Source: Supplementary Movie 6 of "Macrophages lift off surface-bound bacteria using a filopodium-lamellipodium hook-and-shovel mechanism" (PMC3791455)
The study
The authors film cultured mouse macrophages (J774A.1 line) meeting type 1 fimbriated E. coli stuck to glass, and study the mechanics of how the cells handle bound bacteria. The glass is coated with fibronectin, for macrophage adhesion, and the mannose-bearing glycoprotein RNaseB, which the bacterial fimbrial adhesin FimH binds.

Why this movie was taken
It is one of several examples used to track the position of a single bacterium during contact with a macrophage; this one concerns contact by a filopodium (a thin cell protrusion). No inhibitor or antibody treatment is mentioned for it. It is a single-panel, live-cell DIC (transmitted light, greyscale) close-up with no fluorescent marker. The rod-shaped object is the bacterium; the macrophage is not labelled in the frames, but the material at the top is probably its edge. The printed clock runs from 0:00 to 7:57 (min:s), 160 frames, about 3 s apart. Scale bar 2 µm.

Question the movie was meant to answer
What happens to the contact between the filopodium and the bacterium over time, and does the bacterium's position change?

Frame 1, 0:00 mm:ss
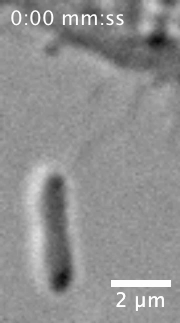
A macrophage is reaching toward an E. coli cell that is stuck to the glass but not yet touched by the main cell body. The bacterium, a rod about 4 µm long, is probably held by many FimH–mannose bonds between its type 1 fimbriae and the RNaseB coating, while the macrophage grips fibronectin, typically through integrins. To take up this prey the cell must bind it and also break it off the surface. FimH makes that harder, because in other work it forms catch bonds that hold longer under tension.

Filopodia are thin membrane fingers around parallel actin bundles. They extend by polymerization at the tip and can pull when actin flows rearward, with myosin often contributing. The movie asks whether one such finger can keep its hold and shift an anchored bacterium.

At the start, the macrophage's thick edge lies roughly 3 µm or more from the nearer bacterial pole. A very faint, slightly bent process crosses most of that gap and ends at or just short of this pole, so a filopodium has probably arrived already; a shorter streak beside it may be another. Contrast is too low to confirm binding, and one frame cannot show force. The rod's present position and tilt are the reference for any later pull.

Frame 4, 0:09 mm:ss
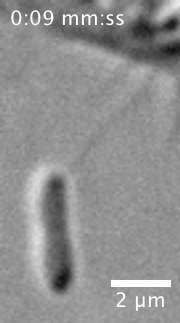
The macrophage is remodelling its edge within seconds, while the bacterium stays held in place. The small knob at one end of the edge disappears within about 3 s, the nearby margin draws back by a few tenths of a micrometre, and folds deeper in the cell sharpen and shift. This looks like ruffling, probably driven by actin assembly and rearward flow.

The faint filopodium persists across the gap. Its initial kink near the base has mostly smoothed out by 0:03, and by 0:09 the shaft has swung slightly sideways, still ending beside the near pole. The shorter streak fades, so it may have retracted or left focus.

Straightening could mean the shaft is being pulled taut between the cell and a bound tip, but a free filopodium swinging with its moving base would look similar. The rod has not measurably moved or tilted, so any pull has not yet overcome its attachment to the glass.

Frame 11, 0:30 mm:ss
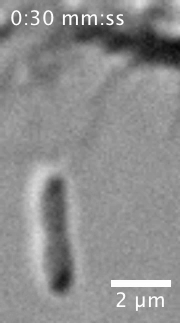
The macrophage is thickening its edge and sending out new membrane, while the filopodium keeps reaching toward the bacterium. From about 0:12, a very faint curved front spreads from the margin to one side of the filopodium, probably the rim of a thin ruffle driven by branched actin. By 0:24–0:27 it lies only about 1 µm from the near pole, and a denser, irregular flap has formed behind it. The nearby edge gathers into a dense, sharply bent band by 0:30, suggesting that cell material is piling up or folding there, though a focus change could add contrast.

The filopodium's root has shifted sideways by about 1 µm, mostly between 0:24 and 0:27, and is now broader and more distinct. The ruffle's rim sweeps up to the shaft at the same time, so part of this root may be ruffle margin rather than filopodium. The far end stays beside the near pole through 0:27, so the shaft pivots about that end. This favours a held tip, but the tip could be gripping the glass rather than FimH. At 0:30 the last stretch is barely resolved, which is not enough to call detachment.

The rod keeps its position and tilt, so its surface bonds still withstand any pull.

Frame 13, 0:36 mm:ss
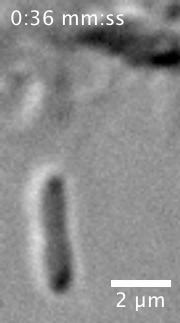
The macrophage is now pushing a broader sheet of membrane toward the bacterium beside its thin filopodium. The faint flap noted earlier becomes a folded protrusion, with ridges running toward the rod by 0:33 and sharpening by 0:36. Its front gains roughly 1 µm in 6 s and stops about 1.5 µm short of the near pole. That is fast for steady growth of a lamellipodium, so a ruffle unfolding or dropping into focus probably contributes, on top of branched actin assembly.

The filopodium is still there at 0:33, a straight shaft running from the thick edge to beside the near pole, so its faintness at 0:30 was not detachment. By 0:36 its basal half is hard to trace and only a faint outer stretch remains. The spreading sheet may be absorbing the base, or the shaft may have slackened or left focus.

The rod keeps its position and tilt, so its anchorage still holds.

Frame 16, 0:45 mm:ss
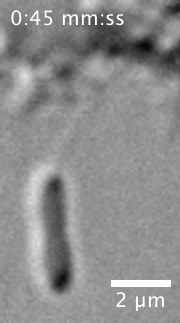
The macrophage's ruffle folds up and then partly collapses instead of advancing on the bacterium. Within 6 s one ridge lengthens from about 1.5 to 2.5 µm. By 0:42 it has tilted so that it points to one side of the rod, and by 0:45 it has broken into shorter folds and small dense knots. The front of the sheet is still roughly 2 µm from the near pole, with no net gain. A ruffle lifting and folding back without gripping the glass could do this, probably as its branched actin turns over. The dense edge band also breaks up, so material there is redistributing or shifting focus.

The filopodium is hard to trace at 0:39, but by 0:45 a faint straight shaft again runs obliquely from the folded sheet to the near pole. Since 0:30 its outer stretch has swung about 0.4 µm across, toward the pole's midline, so the end I treated as a fixed pivot has moved or the true tip lies in the unresolved last stretch. The shaft still reaches the pole, which makes lasting detachment at 0:36 unlikely, but it is weaker evidence for a firmly held tip than before. The rod has not moved or tilted by more than a few hundredths of a micrometre.

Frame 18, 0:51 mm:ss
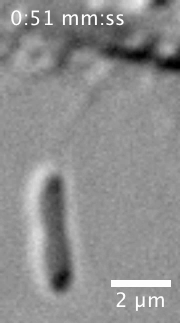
The macrophage withdraws its ruffle and leaves the filopodium as the only visible link to the bacterium. The folded sheet in front of the edge shrinks back by about 1 µm in 6 s. Its outer folds are gone by 0:48, and only a low, irregular margin with one short ridge remains by 0:51. Retraction this fast fits a ruffle that gained no lasting grip on the glass and is folding back as its actin disassembles or flows rearward. Meanwhile, the thick edge regathers into a sharp, dense band.

The filopodium does not withdraw with the sheet. By 0:51 it is a straight, oblique shaft rooted near the dense band, thicker near its base and fading toward the near pole. It therefore seems to have its own support, probably a bundled actin core, and the ruffle likely only obscured its base around 0:36. Its outer stretch has swung further the same way, by another 0.3 µm or so, and now points almost at the pole's midline. A shaft dragged sideways as the ruffle withdrew could do this if its tip is only loosely held. The last stretch is too faint to confirm the grip, and the rod shifts by no more than about 0.02 µm.

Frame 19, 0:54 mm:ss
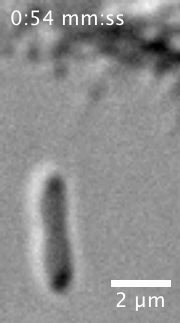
The macrophage starts ruffling again almost as soon as the last sheet has withdrawn. Within 3 s the sharp edge band loosens into a broader, uneven margin, and short stubs and folds a few tenths of a micrometre to about 1 µm long appear on both sides of the filopodium's root. This repeated cycling probably reflects fresh branched-actin assembly, with some contrast change from folds tilting through focus.

On the filopodium, a small dense swelling now sits about 1.4 µm out from the edge band, where the shaft was only slightly thickened at 0:51. It could be membrane bunching on the shaft, a local buckle as tension drops, or a bit of ruffle. A recoiled tip would look similar, but a faint trace seems to continue from the swelling toward the bacterium, which argues weakly against full retraction. The last stretch to the near pole is unresolved, so contact is uncertain here. The rod has not measurably moved.

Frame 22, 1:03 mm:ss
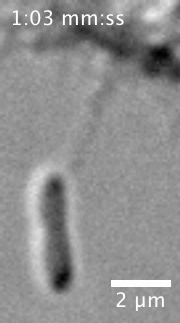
The filopodium is still reaching the bacterium's near pole, and its shaft is now easier to follow than at any recent time. The swelling seen at 0:54 lengthens by 0:57 into a thicker stretch about 1 µm long. By 1:00 a continuous shaft runs from near the edge to beside the pole, making a recoiled tip at 0:54 unlikely. Membrane or cytoplasm spreading along the actin core could do this, though a shaft settling into focus would look similar.

Between 0:54 and 1:03 the outer shaft also swings back by about 0.6 µm, undoing its earlier sweep across the pole. At 1:03 it has a slight bend partway along, so it is probably not under strong tension. Its visible end lies roughly half a micrometre to the side of the pole. Type 1 fimbriae carry rods of about 1–2 µm (PMC3091844) and could bridge that gap, but a tip stuck to the coated glass also fits.

Meanwhile, the macrophage smooths the small folds to one side of the filopodium and gathers a rounded, dense mass on the other. The rod has not measurably moved or tilted.

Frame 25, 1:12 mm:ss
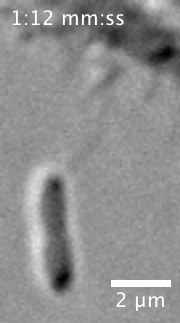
The macrophage keeps its filopodium beside the bacterium, but the shaft now looks slack rather than pulled tight. Its middle bows sideways by roughly 0.3–0.4 µm, most clearly at 1:09, while its visible far end stays next to the near pole. A bowed shaft with a fixed end suggests that the base is moving or being pushed faster than the actin core is drawn in, so little tension is likely to reach FimH now.

Near the root, a thicker streak just over 1 µm long sharpens by 1:06 and points to one side of the rod. It is already moving toward the cell, by a few tenths of a micrometre up to 1:12, when it no longer lines up with the thin outer shaft. It could be a separate ridge or short protrusion being drawn in, or the earlier swelling carried rearward along a kinked shaft.

Another process, under 1 µm long, becomes distinct beside the dense mass by 1:12, while parts of the edge retract slightly. The rod has not measurably moved or tilted.

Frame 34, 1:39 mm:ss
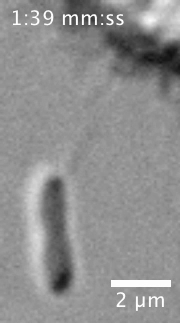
The macrophage keeps its filopodium beside the bacterium while the edge behind it retracts and spreads again, so this contact outlasts another ruffling cycle. The thick streak near the root does not simply fade: by 1:15 it has shrunk to a dense dot close to the edge, and by 1:18 it is merging with the edge, a shift of roughly 0.9 µm in 12 s from its place at 1:06. Rearward actin flow drawing a ridge or membrane swelling into the cell could do this. The thin shaft persists alongside it.

From 1:18 to 1:24 the edge condenses into dense clumps and draws back, leaving small patches of membrane in front. By 1:36 a broader margin has spread over that zone and a stubby process, under 1 µm long, projects from it away from the bacterium. Actin-driven folding and re-extension probably cause this.

The shaft swings and bends slightly as its base is remodelled, but its visible far end stays within about half a micrometre of the near pole. A held tip remains likely, whether on FimH or the coated glass. The bow seen at 1:09 has lessened, yet the rod shifts by only about 0.03 µm, and away from the cell, so any tension is still below what its anchorage can bear.

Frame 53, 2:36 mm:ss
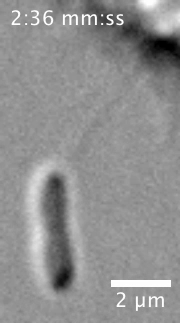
The filopodium keeps its hold beside the bacterium while its base is carried sideways along the macrophage's edge. The edge gathers into a smooth, dense band by 1:48, then loses much of its width on one side, leaving a compact mass by 2:36. This probably reflects actin-driven folding and retraction.

The shaft bends near its root at 1:48. From 1:51 to 2:00 a faint density on it shifts about 0.7 µm toward the cell, at close to 4 µm/min, probably another small swelling or fold travelling rearward. By 2:18 the shaft is straight and at its most distinct, joining a dense, tapered corner of the edge. That shape would fit the shaft being drawn taut, though thickening or better focus would also sharpen it. It then fades and leans more obliquely by 2:36, with its visible end still within about half a micrometre of the near pole. Pivoting through this much base movement supports a held tip.

The rod keeps its tilt but creeps smoothly toward the cell by almost 0.1 µm between 1:39 and 2:36. This begins before the shaft straightens, so it does not simply follow a pull; slow stage drift could cause it too, and the anchorage has clearly not broken.

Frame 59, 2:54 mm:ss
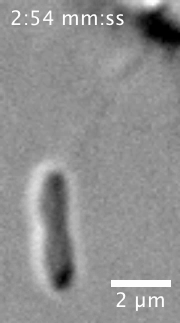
The macrophage pulls its edge back while leaving the filopodium stretched across a wider gap to the bacterium. The dense edge mass retreats by roughly 0.6 µm, and a faint curved flap to one side of the shaft fades away. That fits a poorly anchored ruffle folding back, although a loss of focus could also hide it.

The shaft runs nearly straight by 2:45–2:48, with its visible end still beside the near pole. If that tip is held, the retreating edge must either uncover more of the existing shaft or draw it out, much as retraction fibres form in other cells.

From 2:48 the part near the root thickens into a streak about 1 µm long, most distinct at 2:51. By 2:54 it is slightly offset from the very faint outer shaft. It could be membrane gathered on the filopodium or, as around 1:12, a separate ridge.

The rod continues its slow creep toward the cell by about 0.04 µm, in line with the shaft. A weak pull passed on while the edge retreats would look like this, but the creep is no faster than before, so drift fits as well.

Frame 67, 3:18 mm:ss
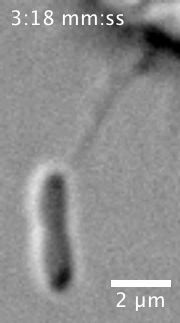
The filopodium now forms a clear, continuous bridge from the macrophage to beside the bacterium's near pole. At 3:03 a small dense swelling sits about 1 µm out from the edge, with a faint shaft beyond it. By 3:09 the two join in one line, so the streak I called possibly separate at 2:54 was probably part of this process, seen at a kink.

From 3:09 to 3:18 the density gathers into a thick root and the outer shaft becomes more distinct, while a low margin spreads beside the root. New actin and membrane may be feeding into the base, or the shaft may be settling into focus. At 3:15 the shaft still bends near the root, so it isn't uniformly taut; by 3:18 its outer part is nearly straight.

Its far end stays within about half a micrometre of the pole, consistent with a held tip. The rod has slipped back away from the cell by about 0.05 µm since 3:00, just as the bridge becomes clearest and straightest. A tightening filopodium should pull the other way, so these small shifts do not report its tension in any simple way.

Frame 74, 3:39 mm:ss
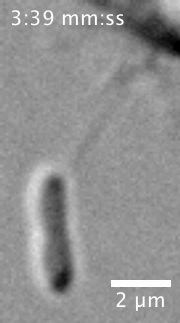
The macrophage reorganizes the root of its filopodium while the outer shaft stays beside the bacterium. The straight bridge persists to 3:21. By 3:24 its thick root has shortened toward the edge, leaving a faint gap before a thickened stretch farther out on the shaft. As the low margin beside it withdraws, this density shifts roughly 1 µm toward the cell by 3:39, ending beside a short stub from the edge.

Rearward flow of actin carrying a membrane swelling inward could do this. The speed, about 4 µm/min, lies between rearward speeds measured in filopodia of other cells: about 2 µm/min in HeLa (PMC6689027) and roughly 9 µm/min, very variable, in a filopodium-like tether (PMC8960877). A fold or buckle travelling along the shaft, or a separate ridge, is also possible. The sharp bend near the root at 3:39 argues against even tension along the whole process.

The visible far end remains near the pole, so the root's fading is probably not loss of contact. The rod settles about 0.03 µm farther from the cell by 3:24 and then stays put: inward movement at the root has not become a measurable pull on the bacterium.

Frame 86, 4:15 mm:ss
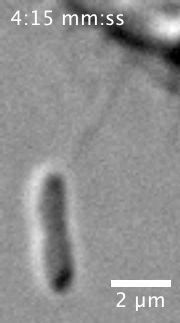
The filopodium goes from bent to nearly straight, buckles, and straightens again, all while staying beside the bacterium, so any tension along it probably rises and falls rather than building steadily. By 3:45 the density near the root has rejoined the edge in one curved process, which supports a swelling or fold on the filopodium over a separate ridge. The shaft is nearly straight at 3:51, then kinks about 1 µm from the edge at 3:57–4:03 while its outer part leans more obliquely. By 4:15 it runs to the edge again with only a slight bend.

The macrophage's remodelling edge probably drives this swinging. A curved fold beside the root changes into a straight ridge by 4:09 and a broader membrane patch by 4:15, consistent with another ruffle, probably powered by branched actin.

The shaft's visible end again acts as a pivot near the pole, though FimH binding and adhesion to the glass remain indistinguishable. The rod's position and tilt change no more than flicker, so even the straighter phases do not visibly displace it.

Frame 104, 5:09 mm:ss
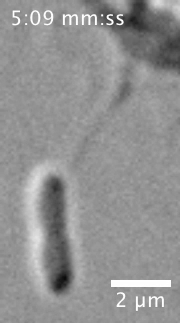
The filopodium reshapes along its length but stays beside the bacterium, while the macrophage's edge swells behind it. A small swelling, distinct by 4:24 midway along a fairly straight shaft, travels steadily toward the cell, covering about 1.6 µm from 4:18 to 4:48 at roughly 3.5 µm/min. It grows broader and lengthens into an irregular streak on the way before reaching the root. This repeats the inward shift before 3:39 at a similar speed, so membrane may again be carried rearward on the actin core. A fold travelling along a slackening shaft also fits.

By 4:51 the shaft is thin and bowed; a new thick stretch then builds near the root by 5:09, where the filopodium curves into the cell. Its outer part is straight, still pointing to within about half a micrometre of the near pole. Meanwhile, the narrow edge band becomes a broad lobe that has moved some 0.5 µm outward near the root, probably through actin-driven spreading, which could relax the shaft.

As the lobe advances, the rod shifts about 0.1 µm away from the cell between 4:48 and 5:09. That is the wrong direction for a pull. A slight push through the shaft or stage drift could do it, and the anchorage still holds.

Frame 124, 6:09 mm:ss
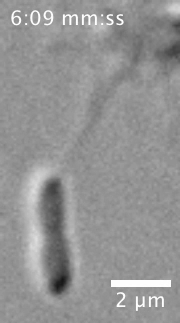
The filopodium outlasts another retreat of the macrophage's edge, and its far end creeps closer to the bacterium's pole. By 5:18 the density near the root has drawn in to a stub under 1 µm long, while the outer shaft stays visible. The two form one kinked process at 5:30, and only a small knob remains by the edge at 5:39. This further inward shift, slower than the earlier ones, again fits membrane bunching rearward or a fold shortening at the root.

The shaft is faint and bent through 5:48, then thickens midway by 6:00. By 6:09 the lobe behind it has thinned and drawn back, exposing a longer, broader, gently curved filopodium. Material may be refilling the shaft, though better focus would also broaden it.

The outer shaft drifts about 0.2 µm toward the pole's midline, gradually from 5:09 to 6:09, so the tip may be sliding or the shaft leaning.

The rod keeps moving away from the cell, by a further 0.08 µm up to 5:48, and about 0.04 µm toward the side opposite the filopodium's root, then starts back. The shaft is kinked at that time, so it cannot be pulling hard; a weak push or drift remains possible.

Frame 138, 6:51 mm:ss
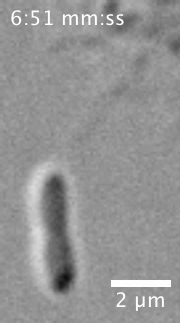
The filopodium thickens into its clearest bridge yet, then slides off the bacterium's pole and probably lets go. By 6:15 it has a sharp elbow near the root, with a straight, dense outer shaft at 6:24. The elbow relaxes into a smooth arc by 6:30, when the shaft ends about 0.4 µm from the near pole. Curvature this strong argues against high tension along the whole process, unless the elbow is itself anchored.

Between 6:27 and 6:39 the outer shaft swings about 0.3 µm sideways off the pole while the root is drawn back. At 6:42 its outer part is faint and displaced; a weak trace returns at 6:45, and from 6:48 the visible end stays about 1 µm from the pole. In other work unloaded FimH–mannose bonds last only tens of milliseconds (PMC4786642), so a slack shaft might let go easily.

The bacterium moves abruptly in the same seconds. By 6:33 its far half has jumped about 0.07 µm toward the root's side while the near pole stays, a turn of about 1.5°; the near half follows by 6:39. Stage drift cannot rotate a rod, so some of its tethers probably shifted or gave way, whether or not the filopodium caused it. The slower creep toward the cell, nearly 0.1 µm since 6:09, could still be drift. The rod remains on the glass.

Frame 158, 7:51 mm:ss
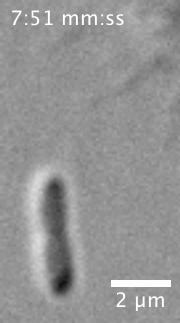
The filopodium has let go of the bacterium, since its shaft draws back and is not seen to regain the near pole. At 7:00 it is a thick, bent process whose visible end lies about 2 µm from the pole, so the retreat at 6:51 was more likely real loosening than focus alone. A short side branch, present since 6:54, leaves the shaft near its thickest point. By 7:12 the outer shaft and this side limb form a tight arch close to the cell, with the shaft's free end over 3 µm from the pole. The dense part moves inward at about 4.5 µm/min, much like the densities that travelled along the shaft while it was attached, so the same rearward flow may now reel in the freed process. A shaft held between two anchors could not fold like this.

A thin, straight shaft, already faint beside the arch at 7:09 and distinct by 7:18–7:21, points toward the bacterium but visibly stops more than 2.5 µm short. As both are visible at once, it is probably another process rather than the arch uncurling.

From about 7:12 the bacterium moves roughly 0.13 µm away from the cell. Relaxing fimbrial tethers could contribute, but with no visible filopodium on it the shift is as large as those during contact, which favours drift. Its hold on the glass outlasted the filopodium's.

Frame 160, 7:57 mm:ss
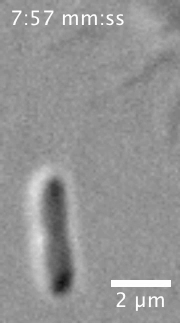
The macrophage ends the movie without renewed contact with the bacterium: only a thin, slightly wavy process remains near the cell, which strengthens the case that the filopodium has let go. Its thin outer stretch is still visible at 7:54 and fades by 7:57, when the distinct part ends more than 3 µm from the near pole. A fade within one 3 s interval is more likely the end lifting out of focus than real shortening, though depolymerization or rearward flow could add to it. A hidden tether cannot be excluded.

The bacterium does not move or turn in this interval. Over the whole movie, contact probably lasted about 6.6 min, through repeated bending and straightening. The bacterium wandered within roughly 0.2 µm, toward the cell and away from it, and ends about 0.1 µm farther from the cell than it began. Such slow wander is not separable from drift; only the small turn at 6:33 clearly belongs to the bacterium. This contact therefore ended, probably at the filopodium's hold, without breaking the bacterium's attachment to the glass; no uptake is seen.

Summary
A macrophage and the coated glass compete for one E. coli cell. The bacterium is probably held down by many FimH–mannose bonds, while the macrophage reaches it with a single filopodium, normally an actin-cored finger. At 0:00 this filopodium already extends to, or just short of, the bacterium's near pole. The edge behind it keeps ruffling: a membrane sheet advances from 0:12 to 0:36 and has withdrawn by 0:51. The filopodium's outer stretch swings about 0.7 µm across the pole and back by 1:06, then stays within about half a micrometre of the pole while its base is carried along the edge (1:48–2:54). The shaft alternates between straight and bent (3:51–4:15), and swellings repeatedly travel along it toward the cell, so tension probably fluctuates. After a thick bridge at 6:24–6:30, the outer shaft slides off the pole by 6:39, lies about 1 µm away from 6:48, and is folded into an arch near the cell at 7:12. By 7:57 only a thin process remains and the thick edge has largely left the view. The bacterium stays on the glass, with no uptake seen.

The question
The movie answers this partly. The filopodium probably keeps contact for about 6.6 min and then lets go between about 6:36 and 6:48. Release is well supported by the sideways slide, the arch at 7:12 and the wide gap afterwards. Binding itself is less certain, because the last half-micrometre is unresolved and the tip could have held the coated glass.

The bacterium's position hardly changes. It wanders within about 0.2 µm: toward the cell by 3:00, away from it by 5:48, back again by 7:00, and away once more by 7:57. It moves away while the macrophage's edge advances (4:48–5:48), and moves about 0.13 µm after release, with no visible filopodium attached. Bacteria on the glass in another movie of this study drift together by about 0.2 µm in 8 min, so this slow wander does not demonstrate a pull. One event is different: at 6:33 the rod's far half jumps about 0.07 µm and turns it by about 1.5°, with the near half following by 6:39. Drift cannot do that, so some anchoring tethers probably shifted as the contact ended. Detachment from the glass clearly did not happen. The study's caption for a related movie likewise reports displacement only after a lamellipodium arrived, despite a 14 min filopodial contact.

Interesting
1. Densities travel along the filopodium toward the cell again and again (from 1:06, 1:51, 3:18 and 4:18), several at 3.5–4 µm/min, and the freed process draws in at about 4.5 µm/min. This suggests one steady rearward flow that runs whether or not the tip is held. I am fairly sure of the motion and unsure whether it is membrane carried on actin or travelling buckles, which twisting actin shafts form in other cells (PMC8960877). Imaging labelled actin and membrane together, with and without myosin inhibition, would separate these.

2. The filopodium outlasts several ruffles at its base, so its stability may depend on a separate actin bundle or on the held tip. I am fairly sure of the persistence. Comparing filopodium lifetimes beside wild-type and FimH-lacking bacteria, the latter attached by another means, with and without Arp2/3 inhibition, would test this.

3. The bacterium's abrupt turn coincides with the filopodium sliding off its pole. Tethers stretched earlier may have snapped back, or the two may be unrelated, as it happens once. I am fairly sure of the turn and unsure of its cause. Fiducial beads on the glass would remove drift, and soluble mannoside during contact would test FimH dependence, although it could also loosen the bacterium from the glass.

